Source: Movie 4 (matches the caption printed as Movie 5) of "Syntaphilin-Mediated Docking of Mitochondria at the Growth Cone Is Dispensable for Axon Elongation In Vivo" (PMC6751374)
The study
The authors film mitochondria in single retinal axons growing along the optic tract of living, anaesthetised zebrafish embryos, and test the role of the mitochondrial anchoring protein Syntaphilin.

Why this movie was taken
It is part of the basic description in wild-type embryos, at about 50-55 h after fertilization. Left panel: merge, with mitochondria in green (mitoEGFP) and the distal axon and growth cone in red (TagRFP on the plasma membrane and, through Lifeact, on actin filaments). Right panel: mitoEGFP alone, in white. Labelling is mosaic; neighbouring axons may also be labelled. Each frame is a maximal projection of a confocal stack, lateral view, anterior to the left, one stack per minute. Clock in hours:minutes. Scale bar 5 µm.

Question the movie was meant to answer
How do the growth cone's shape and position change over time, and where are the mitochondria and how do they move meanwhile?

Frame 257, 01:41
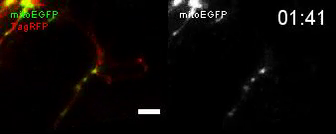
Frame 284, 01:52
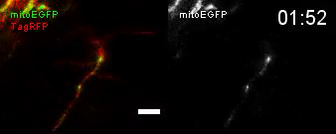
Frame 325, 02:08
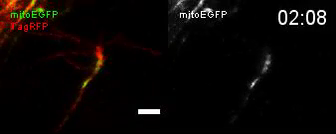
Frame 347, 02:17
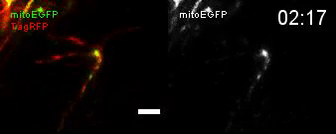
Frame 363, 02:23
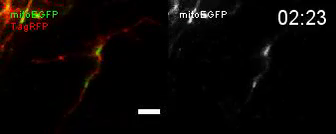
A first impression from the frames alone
Mitochondria repeatedly stop at what looks like one place in the shaft. Seen: a mitoEGFP body lies at nearly the same spot (within about 1-2 µm by eye in the field) at 01:39, 01:52, 02:01 and 02:06. It moves forward to join the front string by 02:12. At 02:24-02:28 a mitoEGFP group is back near that spot, again about 7-8 µm behind the front cluster, and pauses before moving forward by 02:33. The notes describe the back-and-forth as competing motors or intermittent docking, but not as the reuse of one site. Established: mitochondria can be held on microtubules by anchors such as Syntaphilin. Inference: the site may have a lasting local cue, such as a microtubule end or overlap, a calcium hot spot, or a membrane contact. The spot is near the bend and filopodium root seen around 01:11, so it may be a remnant of the earlier cone base. Shaft drift and one stack per minute make coincidence possible.

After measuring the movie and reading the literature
Mitochondrion shuttles; no proven favourite stopping place
In one growing zebrafish eye axon, a mitochondrial cluster stayed about 12 minutes at one spot, left, stayed about as long 3 micrometres ahead, then slid back close to the first spot, which is not more than chance shuttling would give.

The question is whether mitochondria in this retinal axon keep stopping at one marked place in the shaft, about 8 µm behind the growth cone. The decisive registration to neighbouring axons could not be done, and only one axon is available.

The movement is real. Tracing the shaft and plotting mitoEGFP along it shows one bright body shuttling over 5-6 µm. A body lies at 10.9-11.1 µm from the lower field edge at 01:39, 01:52 and 02:01, at 10.0 µm at 02:06, and averages 10.8 µm at 02:25-02:31. The reader's estimate of 1-2 µm is fair.

The count of visits shrinks on inspection. 01:52 and 02:01 are one stay of 12 stacks. The 01:39 body cannot be followed, because several bodies cross. The last visit is a slow reversal. In between, the body rested equally long at 13.75 µm. So there are 3 steady rests at 3 places, and 0 of 7 strict pause pairs repeat a place.

Is the spot preferred? The fullest 1 µm is at the proposed site, which favours the idea, but it holds 31% of the time, against 45-48% in randomised tracks (p = 0.92-0.95). The closeness of the return has p = 0.11-0.12. These tests are weak: a simulated one-site track is only just detected (p = 0.046). A preference is unproven, not excluded.

Other hints favour a local site. A bend stays near 11-13 µm, a second faint body halts near 10.5 µm once, and a red peak remains there when little mitoEGFP is present. The red peak was absent about ten minutes earlier, and projection through a bend could produce part of this.

Syntaphilin is an unlikely cause. Two of two double-mutant movies opened still show long dwell (coarse tracing), and the authors conclude that it does little along the shaft at this age.

The authors plotted this. Figure 4A appears to be a kymograph of this movie, with the same zigzag and one late stop matching the 13.75 µm rest. I found no comment on return to a place. The general idea is known: in living zebrafish axons, 16 mitochondria followed over one region slowed at distinct foci, some without a resident mitochondrion, and local cytoskeleton or calcium were suggested.

Seen: shuttling, two equal rests and one return. Untested: any cause. My verdict is ordinary back-and-forth transport, about 65% likely; a local retaining site, about 25%, would be an instance of something already described.

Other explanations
1. A lasting local retaining site (bend, swelling, microtubule end, calcium): about 25% (inference; microtubules and calcium were not imaged). For: a bend stays at 10.9-13.0 µm; a TagRFP peak near 10 µm persists at 02:19-02:22 with little mitoEGFP (red 63 v 32 and 50 at the sides, mito about 8); a second faint body halts there (1 event); the fullest 1 µm is there. Against: no such red peak at 02:08-02:11; occupancy is not beyond the null; an equally long rest lies 3 µm ahead. Projection through a bend can mimic brightness or slowing.

2. Syntaphilin anchoring there: about 5% (inference). Long dwell also occurs in 2 of 2 double-mutant movies, and the authors say Snph does not play an important role in stalling along the axon at this stage.

3. Fixed spacing from the cone as sole cause: about 5% (inference). Distance to the trace end is about 8-10 µm at the visits but 5-7 µm during the 13.75 µm rest. The trace end moved only 3-4 µm, so position in the shaft and distance from the cone are poorly separated.

4. Drift or tracing error: can shift positions by about 1 µm, enough to make or hide a coincidence, but not the shuttling, which is in the authors' own kymograph.

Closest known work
PMC6579510 (Wehnekamp et al., eLife 2019; opened): the nearest. In zebrafish sensory axons in vivo, 16 mitochondria tracked along the same region slowed at distinct foci, often at stationary mitochondria but some on "free" segments; they propose local cytoskeleton, calcium hot spots or substrate availability. Same idea and explanations, far better resolution. What differs here: retinal axon, just behind a growth cone, mainly one body, minutes not seconds. What is left as new is only the untested link to a former cone base.

PMC7873188 (Sci Rep 2021; opened): synaptic vesicle precursors pause at microtubule ends in C. elegans axons. Same candidate mechanism, different cargo.

PMC6751374 (source; opened): plots the movie, no reuse claim found.

PMC6823667, PMC5563073 and PMC4705540: seen in search only, not opened.

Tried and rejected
Drift from neighbouring axons: the first attempt locked on to the burned-in labels; the masked version ran to the edge of the search range because the neighbours are streak-like and clipped. Neither is used. My earlier statement that the body rested longest at 13.75 µm is withdrawn: the stay at 11.0 µm is as long. The pause-position null is given little weight because its closest pair lies within one stay. Kymographs of other movies are coarse; the dwell histograms take the brightest peak in a preset window. EB3, calcium, many wild-type axons and a quantitative mutant comparison of reuse could not be tested.

